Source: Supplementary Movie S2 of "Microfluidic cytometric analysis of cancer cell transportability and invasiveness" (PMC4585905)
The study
The authors build a microfluidic chip that sorts suspended breast cancer cells first by size, in an array of tilted rows of triangular microposts, and then by how well they pass through narrow gaps, a property they call transportability. They compare cell lines, drug treatments and tumour samples.

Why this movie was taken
It shows the second part of the chip, the trapping barrier array, in operation. The view is a single greyscale transmitted-light panel with no fluorescent marker. The outlined rectangles are microposts (25 × 10 µm by design) in a channel 30 µm high; the round objects are suspended cells. Across the whole array the gaps between posts narrow from 15 µm on the inlet side to 4 µm at the outlet; which part is filmed is not stated. Medium is normally pumped at 10 µL/min; the paper's overview has inlet to outlet running left to right. The cell line, treatment and frame interval are not given for this movie. The scale bar reads 100 pixel.

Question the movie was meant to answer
How do individual flowing cells behave when they meet the gaps between the posts?

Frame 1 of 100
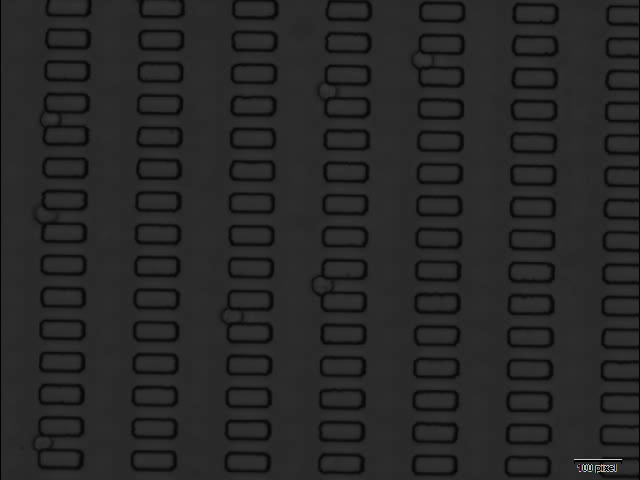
These are suspended, rounded cells, breast cancer cells in the study, being pushed by flow against a series of barriers whose gaps are narrower than they are. In suspension, the actomyosin cortex just under the membrane holds a cell nearly spherical. To enter a gap, the pressure difference across the cell must bend that cortex, shift the cytoplasm and, where the gap is narrower than the nucleus, squeeze the nucleus, typically the stiffest large structure. Friction and adhesion against the post walls then resist its slide through. Transportability therefore combines size, deformability and surface interactions. This passage is passive and driven by flow, unlike active migration. The movie will test whether each cell deforms and passes, or stays trapped.

Seven cells are visible, each lodged in the entrance of a gap on the same side of its posts, as expected if flow runs from inlet to outlet in the usual direction. Scaled to the 25 µm posts, the cells are roughly 10–12 µm across and the gaps about 7–8 µm. Entry has already begun: a rounded front holding roughly half to three-quarters of each cell's length lies past the post faces, while the wider rear still bulges upstream. The cells therefore differ in how far the flow has already deformed them. Three sit at the most upstream barrier in view and four at later ones; those four have probably already squeezed through earlier gaps. One frame cannot show whether any cell is permanently arrested or only pausing.

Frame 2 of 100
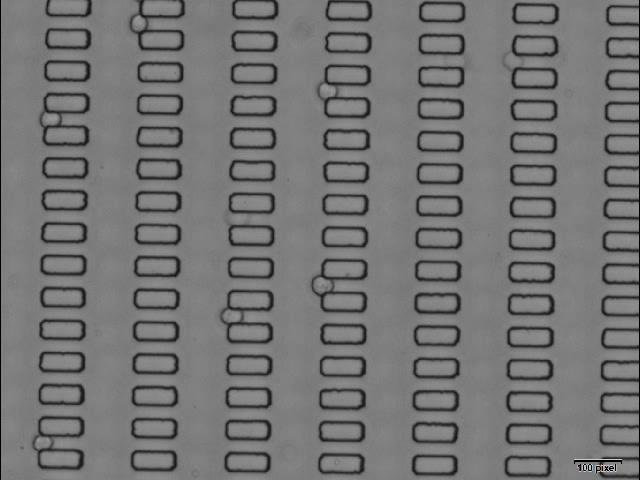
Passage proves to be intermittent: a cell stalls at a gap mouth, then yields and moves quickly. One of the three cells at the most upstream barrier has left, and a faint cell now sits two barriers downstream in nearly the same lane, so it probably cleared two gaps within one frame interval. The cell at the fifth barrier has also gone, with faint images at that gap's exit and at the next entrance; blurring or blending of a fast move would explain both. This supports the earlier inference that downstream cells had already squeezed through gaps.

Entry is probably the slow step. Once the cortex has bent and the widest part, perhaps the nucleus, is inside, resistance falls and flow sweeps the cell on. Five cells have not moved, including two at that first barrier, so similar gaps hold some cells longer. Size, stiffness, adhesion or time already spent deforming could differ. A newly arrived cell is lodged at the second barrier.

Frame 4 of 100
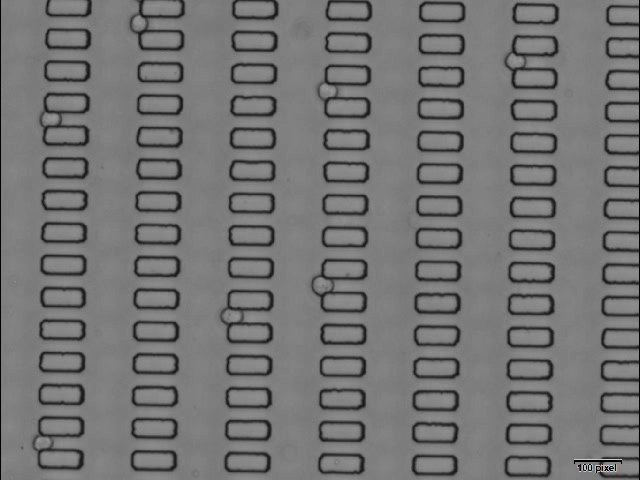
Two cells respond differently after clearing a gap. The cell that left the first barrier keeps going: its faint image moves from the third barrier to the fourth, with a smear leading from there to a faint ring at the fifth now, about one gap per frame. The cell that cleared the fifth barrier has instead been caught at the sixth, where it is sharply outlined. It is not fully arrested: its rounded front is already in the gap and its whole body has crept in by about 0.6 µm in the last frame, so it is deforming again under steady pressure. Clearing one gap therefore does not guarantee quick passage through the next.

In other constriction assays, a cell still elongated or softened by one squeeze can enter the next more easily, because its cortex and cytoplasm recover slowly. That may help the fast cell, but it could simply be smaller or softer.

Six other cells have not measurably advanced, so the flow force has not yet overcome their resistance.

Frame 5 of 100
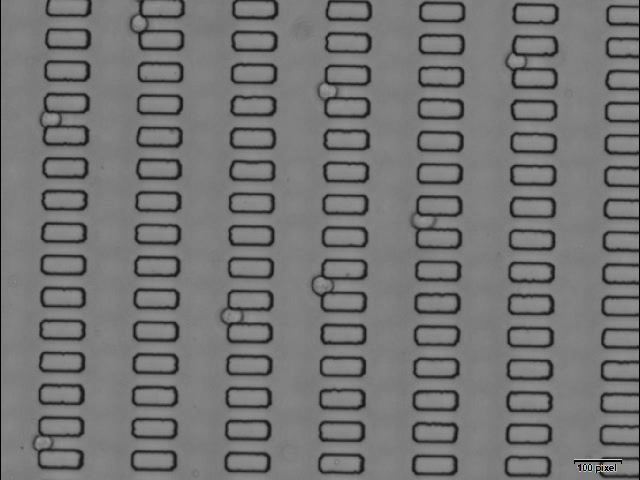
The cell moving fast through the array is now entering the fifth barrier: where there was only a trace before, a distinct cell body is wedged in the gap. It is almost certainly the same cell, since a faint ring had just reached this gap's mouth along the same lane. Its run of about one gap per frame is slowing here.

This cell is already deforming. It is about 14 µm long and 9–10 µm across where it bulges upstream, with a rounded front well inside the gap, while most of its neighbours remain more nearly round at their gap entrances. Pressure behind it is probably pushing cytoplasm forward and stretching the cortex. Its soft outline means some of that length could be motion blur or frame blending.

The cell at the sixth barrier is creeping inward: front and rear have both advanced by about 0.5 µm since the previous frame, so its stall is a slow entry rather than an arrest. The other six have not measurably advanced, so their resistance still balances the flow force.

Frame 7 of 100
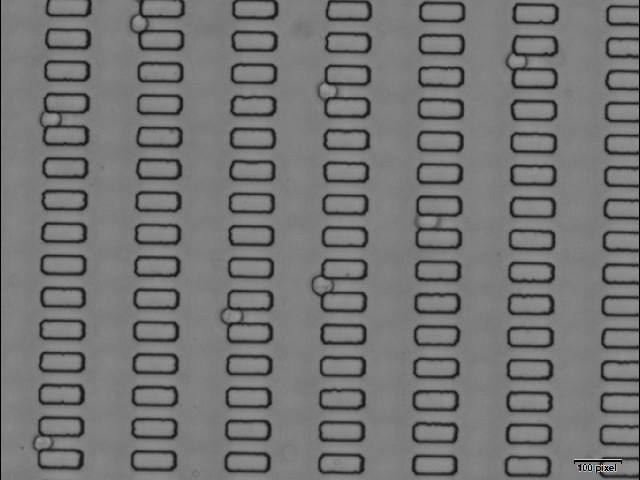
The cell at the fifth barrier is squeezing into its gap rather than shooting through it. It advanced about 2 µm by the next frame, and its upstream bulge has largely disappeared between the posts; the current frame repeats that image and adds no new movement. Because its length stays near 14 µm, front and rear have moved forward together. It probably stretched on arrival and is now sliding while the posts hold its sides narrow, although its faint, blurred outline makes those edges uncertain.

This qualifies my earlier idea that flow sweeps a cell on once its widest part is inside: here most of the body is in, yet it moved only a couple of micrometres where earlier it covered a whole gap. Friction or adhesion along the walls, viscous rearrangement of cytoplasm and cortex, or a nucleus still being squeezed could each hold it back, and the nucleus cannot be seen here.

The cell at the sixth barrier keeps creeping inward, by another 0.3 µm, more slowly than just after it arrived. The other six have not measurably advanced, still held under the same pumped flow.

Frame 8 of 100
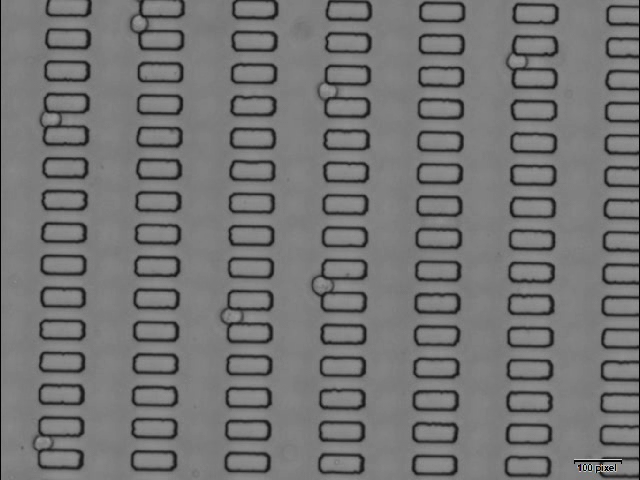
The cell that was squeezing into the fifth barrier has let go. After advancing only about 2 µm earlier, it is now a faint smear drawn along the whole length of the gap to its exit, so it ran through the posts within this frame. Slow entry followed by sudden exit suggests that resistance lasts while the posts grip the wide part of the cell body. It falls sharply once the widest or stiffest part, perhaps the nucleus, clears the entrance, or once wall adhesions break. This fits my caution that being mostly inside a gap is not yet passage.

No cell has appeared in its lane at the sixth or seventh barrier, as expected if it is only now leaving the fifth. The smear points downstream and nothing appears upstream, so it did not escape backward.

The cell at the sixth barrier crept in by perhaps 0.2 µm more. The other six have not measurably advanced, including the large one at the fourth barrier, so the release was local rather than a general surge in flow.

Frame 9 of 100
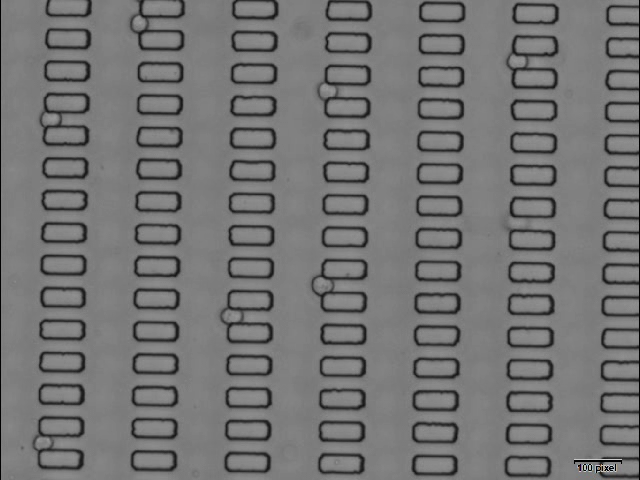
The cell that released from the fifth barrier has been caught again at the next one: a faint cell body now occupies the gap directly downstream, in the same lane of the sixth barrier. A faint trail runs from the fifth gap's exit toward it, so this is almost certainly the same cell rather than a new arrival.

The cell's faint outline already reaches into the gap and is longer than its neighbour on the same barrier, which has itself crept most of the way in. It may have kept some elongation from the previous squeeze, with its cortex not yet fully rounded up, or it may simply be smaller or softer. Blur or frame blending could also exaggerate that reach, so its shape is only suggestive.

That neighbour may have crept in slightly again. The other six cells have not clearly advanced. Under the same pumped flow, one cell keeps alternating between holding and release while most of the others remain held.

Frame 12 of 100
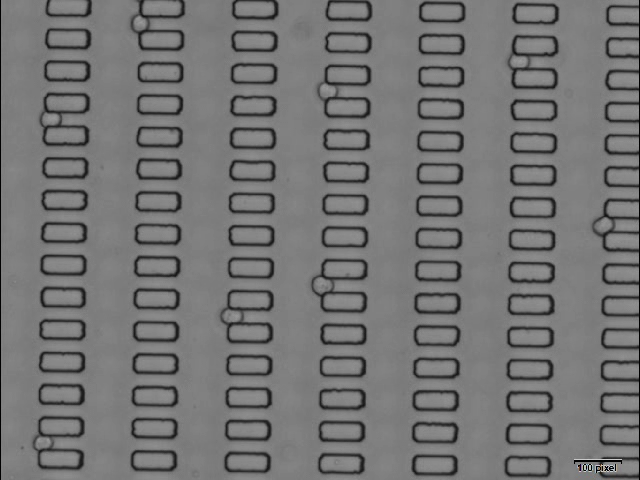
The travelling cell has cleared the sixth barrier and been stopped at the seventh. It smeared through the sixth gap and toward the next barrier in the preceding frame, and a sharply outlined cell now sits in the same lane at the last barrier in view, so a new arrival is unlikely.

Its recovery is informative: it is now compact, about 11–12 µm across and slightly angular, with just over half of its body upstream of the gap. Cortical tension and cytoplasmic elasticity have probably restored a nearly round shape within a frame or two, though flow pressing it against the posts could also shorten it. That weakens my suggestion that retained elongation eased its passage, as well as the idea that it is simply smaller. Greater softness or weaker wall adhesion remains plausible.

The other cell at the sixth barrier has crept inward by almost 1 µm, its front and rear together, and its creep is speeding up. The upper second-barrier cell has also moved in by nearly 0.5 µm. The remaining five have not measurably advanced.

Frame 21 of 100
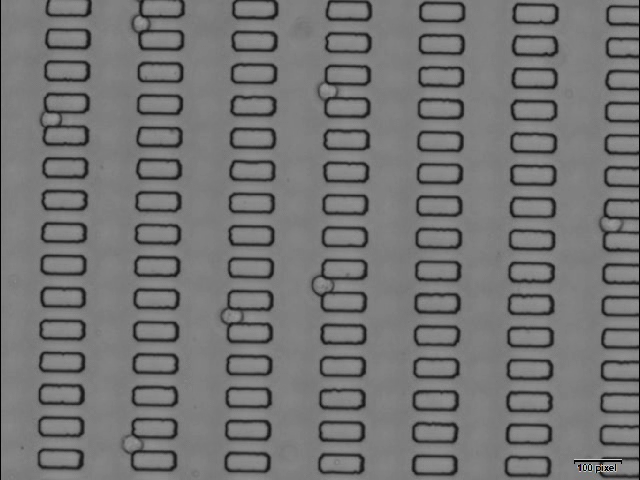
Two cells that had long been held have now yielded, so for them a stall was a delay rather than permanent trapping. The cell at the sixth barrier crept in faster until its body was nearly inside, then swept through the gap around frame 15. A faint outline smearing into the same lane of the seventh barrier at frame 17 shows it crossing that gap too, without lodging. The lower first-barrier cell sped up from almost no motion, advancing about 1.5 µm over six frames, then crossed to the second barrier by frame 20, where it sits stalled again.

The cell at the seventh barrier shows the same acceleration. It barely moved for several frames, then sped up, advancing about 4 µm in all, with a rounded front now well inside the gap. In micropipette aspiration of leukocytes, a cell flows in continuously once the applied pressure overcomes cortical tension (PMC10225623). Since this cell already had a rounded front inside the gap when it arrived, slow yielding of cortex, cytoplasm or nucleus, or loosening wall contact, could explain the acceleration better than a pure entry threshold.

The upper second-barrier cell crept by another 0.4 µm. The other four cells have barely advanced, arguing against a general surge.

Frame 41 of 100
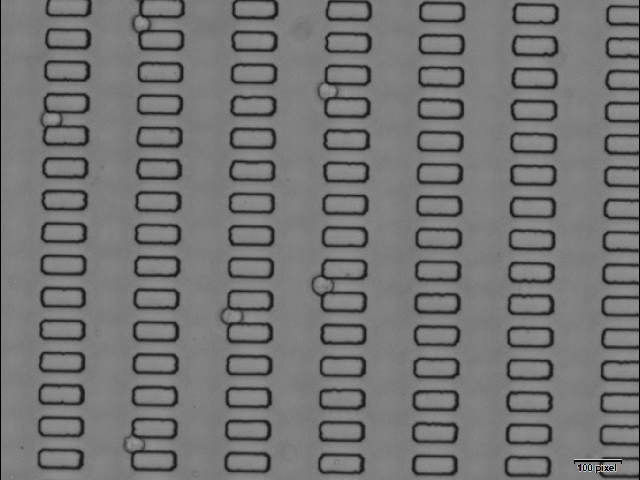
The cell at the seventh barrier has finished its entry and gone, the expected outcome once its rounded front was well inside the gap. At frame 23 almost its whole body was between the posts; at frame 24 it was a faint smear running along the gap toward the edge of view, and the lane then emptied and stays so. Slow entry again ended in a sudden run through.

The six remaining cells are all still held at the same gap entrances, five of them since the start or nearly so. The lower second-barrier cell settled inward by about 1 µm, most of it within a few frames of its arrival and very slowly afterward, as expected if a quick elastic response gives way to viscous creep. The long-held first-barrier and upper second-barrier cells crept by only about 0.3 µm.

The array is thus sorting by time: quick cells have left, and slow ones make up what remains. Size alone does not explain this, since the departed cell, at 11–12 µm, was no smaller than several still held upstream. A stiffer cortex or nucleus, or stronger wall adhesion, probably contributes, but small gap differences are possible, and these stalls may still prove temporary.

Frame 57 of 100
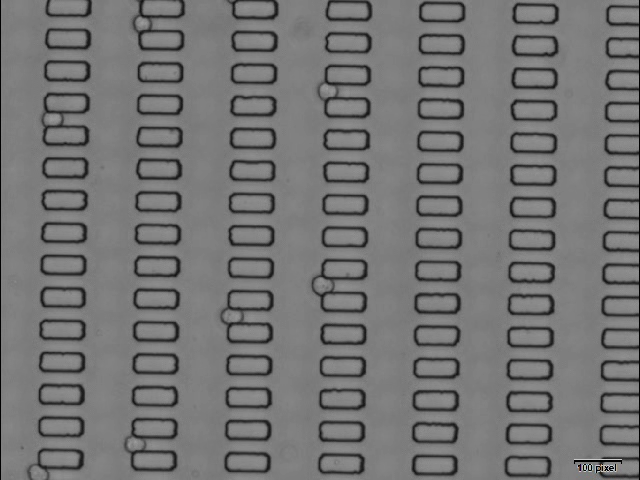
Flow is still delivering cells, so the long stalls upstream are not explained by a stopped pump. A new cell arrived from upstream at about frame 50 and has sat at a first-barrier gap, partly cut off by the edge of view, through the current frame. It settled into the gap by roughly 0.5 µm soon after arriving and then slowed. Like the others, it is probably held by its cortex and contents, which must deform before it can enter. A dark sliver has also stayed at the entrance of a third-barrier gap on the opposite edge of view since frame 53, probably another arrival, though too little shows to be sure.

The six held cells all remain at the same gap entrances. The long-held first-barrier cell has crept inward by about 0.6 µm and both second-barrier cells by about 0.4 µm, gradually and without a jump, while the three at the third and fourth barriers show no advance. This creep would fit slow, viscous yielding of cortex and cytoplasm under steady pressure, with the downstream cells stiffer, more adherent or in tighter gaps. None of these cells has crossed, so whether they are permanently trapped remains open.

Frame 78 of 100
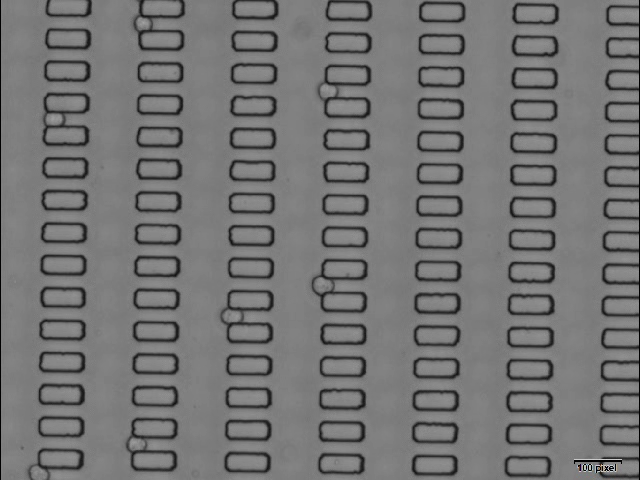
While most cells creep, one has probably run the rest of the array. The cell cut off by the edge of view at the third barrier let go around frames 62–63; dark outlines then appear in order along that edge at the fourth barrier, the fifth (frame 66), the sixth and seventh (frames 69–71), and are gone by frame 74. If these are one cell, it held at the third barrier for about ten frames, then passed four more in fewer than ten, so the pumped flow is still strong enough to drive quick passage.

The held cells keep creeping. The long-held first-barrier cell has moved about 1 µm farther into its gap, gradually and without a jump. The lower second-barrier cell has advanced by 0.6–1 µm, and the upper one by about half a micrometre. Their cortex and cytoplasm are probably yielding viscously under steady pressure, although sliding at the post walls could contribute. Similar creep preceded the lower second-barrier cell's earlier crossing, so these cells may be approaching release, but none has crossed.

The three held cells at the third and fourth barriers have advanced by no more than about 0.2 µm and remain round, so creep is not uniform. They may be stiffer, larger relative to their gaps or more adherent. The latest first-barrier arrival has crept in by about 0.4 µm.

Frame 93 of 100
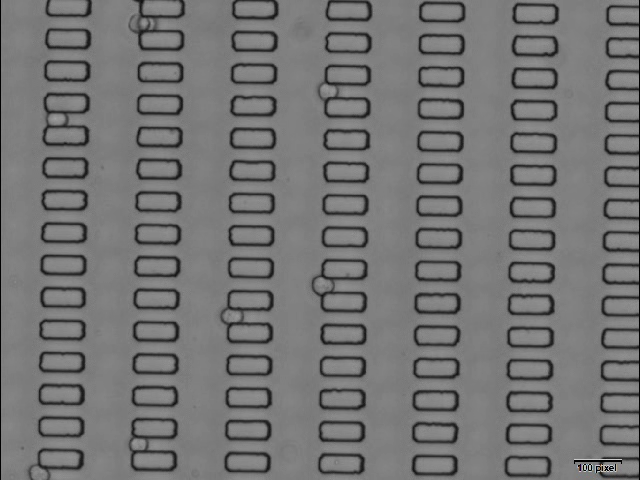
The creeping cells are still yielding to the flow. The long-held first-barrier cell has moved in by another 1.5 µm or so, bringing essentially all of its body between the posts with a blunted front, and the lower second-barrier cell has advanced by about 1 µm. Progress is gradual, as expected if cortex and cytoplasm deform viscously or the cells slide against wall friction. Neither has crossed, and the fifth-barrier cell showed that being mostly inside is not yet passage.

A second cell has arrived at the upper second-barrier gap: a faint streak led toward it at frame 89, and two overlapping outlines were there at frame 90. The channel is 30 µm high, so two 10–12 µm cells can overlap at different depths. The original cell then sped up, moving in by nearly 2 µm in about four frames after only about 0.3 µm in the previous eleven. The newcomer may have pushed it or blocked flow past it, raising the pressure on it; chance timing cannot be excluded. Another arrival, at about frame 83, probably lodged in the next gap of that barrier, mostly out of view.

The third- and fourth-barrier cells remain round and have barely moved, as has the latest first-barrier arrival, so resistance still differs between cells or gaps.

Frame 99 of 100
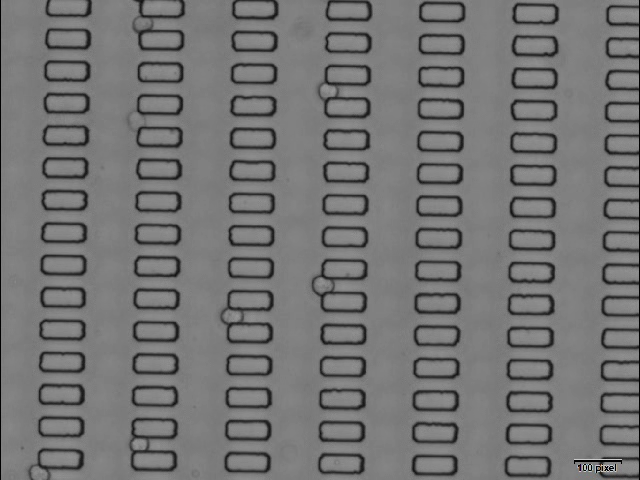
Two long-held cells have finally passed. At the upper second-barrier gap, the original cell, joined by a newcomer a few frames earlier, ran forward: it is smeared along the gap at frame 95 and reaches the exit at frame 96, with a trail curving on toward the third barrier at the edge of view. The single outline left behind is the newcomer, which has itself crept in by about 2 µm since frame 93. A faint mark at the fourth barrier's edge now may be the released cell moving on.

The long-held first-barrier cell crept in by another 1.5–2 µm, then left its gap and reached the second barrier by the current frame, where a faint, rounded body now sits at the mouth of the same lane. Once more, slow yielding ends in sudden release, probably as its widest or stiffest part clears the posts or its wall contacts break. It looks nearly round again, suggesting rapid elastic recovery, though its outline is blurred. Its stall since the first frame was therefore a long delay rather than permanent trapping.

The lower second-barrier cell has barely advanced. The third- and fourth-barrier cells and the latest first-barrier arrival remain held, so within this movie their stalls could be permanent or simply longer.

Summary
Suspended cancer cells are pushed by flow into gaps narrower than their rounded bodies. Each must bend its cortex, move cytoplasm and perhaps squeeze its nucleus while overcoming wall friction or adhesion. Seven cells were lodged at frame 1, each already part-way into its gap.

One left the first barrier by frame 2 and passed the next few gaps at about one per frame. It stretched and slid at the fifth (frames 5–7), ran through at frame 8, paused at the sixth and stalled compactly at the seventh by frame 12. It then entered with increasing speed and ran out at frame 24. Another cell crept into the sixth barrier from frame 3, released around frame 15 and crossed the seventh at frame 17 without lodging. A first-barrier cell crossed to the second by frame 20.

Later, mainly slow cells remained, although one probable cell at the edge of view ran from the third barrier past the seventh (frames 62–72). A newcomer joined the upper second-barrier cell at frame 90; that cell then sped up and passed at frames 95–96. A first-barrier cell held since the start, after creeping about 5 µm, reached the second by frame 99. Three cells, at the third and fourth barriers, moved by less than 0.5 µm in the whole movie.

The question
The movie answers it largely. Individual cells stall at a gap entrance, often creep inward with increasing speed, then release suddenly, and may stall again downstream or pass the next gap at once. The clearest evidence is entry and exit at the seventh barrier (frames 12–24), creep and release at the sixth (frames 3–17), squeezing and release at the fifth (frames 5–8), and the long-delayed crossing by frame 99. Delays range from about one frame to the whole movie, so cells do not simply pass or become trapped.

Fast moves are recorded only as faint smears; these support most identities between barriers, but not every one. About a third of the frames repeat the one before and the frame interval is unknown, so absolute times are unavailable. The movie cannot separate stiffness, nuclear size, adhesion and small gap differences, or show whether the last held cells are permanently arrested.

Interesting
First, accelerating creep preceded release in several cells. This could be viscous yielding of cortex and cytoplasm, or frictional sliding. I am confident of the creep, but not its cause. Stepping the pressure, with and without actomyosin inhibitors or an anti-adhesive wall coating, would help separate them.

Second, the upper second-barrier cell, after creeping about 2.5 µm in nearly 90 frames, moved nearly 2 µm in about four frames once another cell arrived behind it, and passed soon after. Neighbours may help each other through by pushing or by blocking flow past the held cell. This is one case, so confidence is low; comparing release times with and without a second arrival would test it.

Third, the travelling cell regained a compact shape within a few frames, yet was held about twelve frames at the seventh barrier after quicker earlier passages. Repeated squeezing may not ease passage, but local gap differences are equally plausible. High-speed tracking through identical, measured gaps would test it. Likewise, three cells stayed round and barely crept while others of similar size yielded. They may have a stiffer cortex or a larger nucleus; nuclear and actin labels, a viability dye and reloading cells into other gaps would test that.

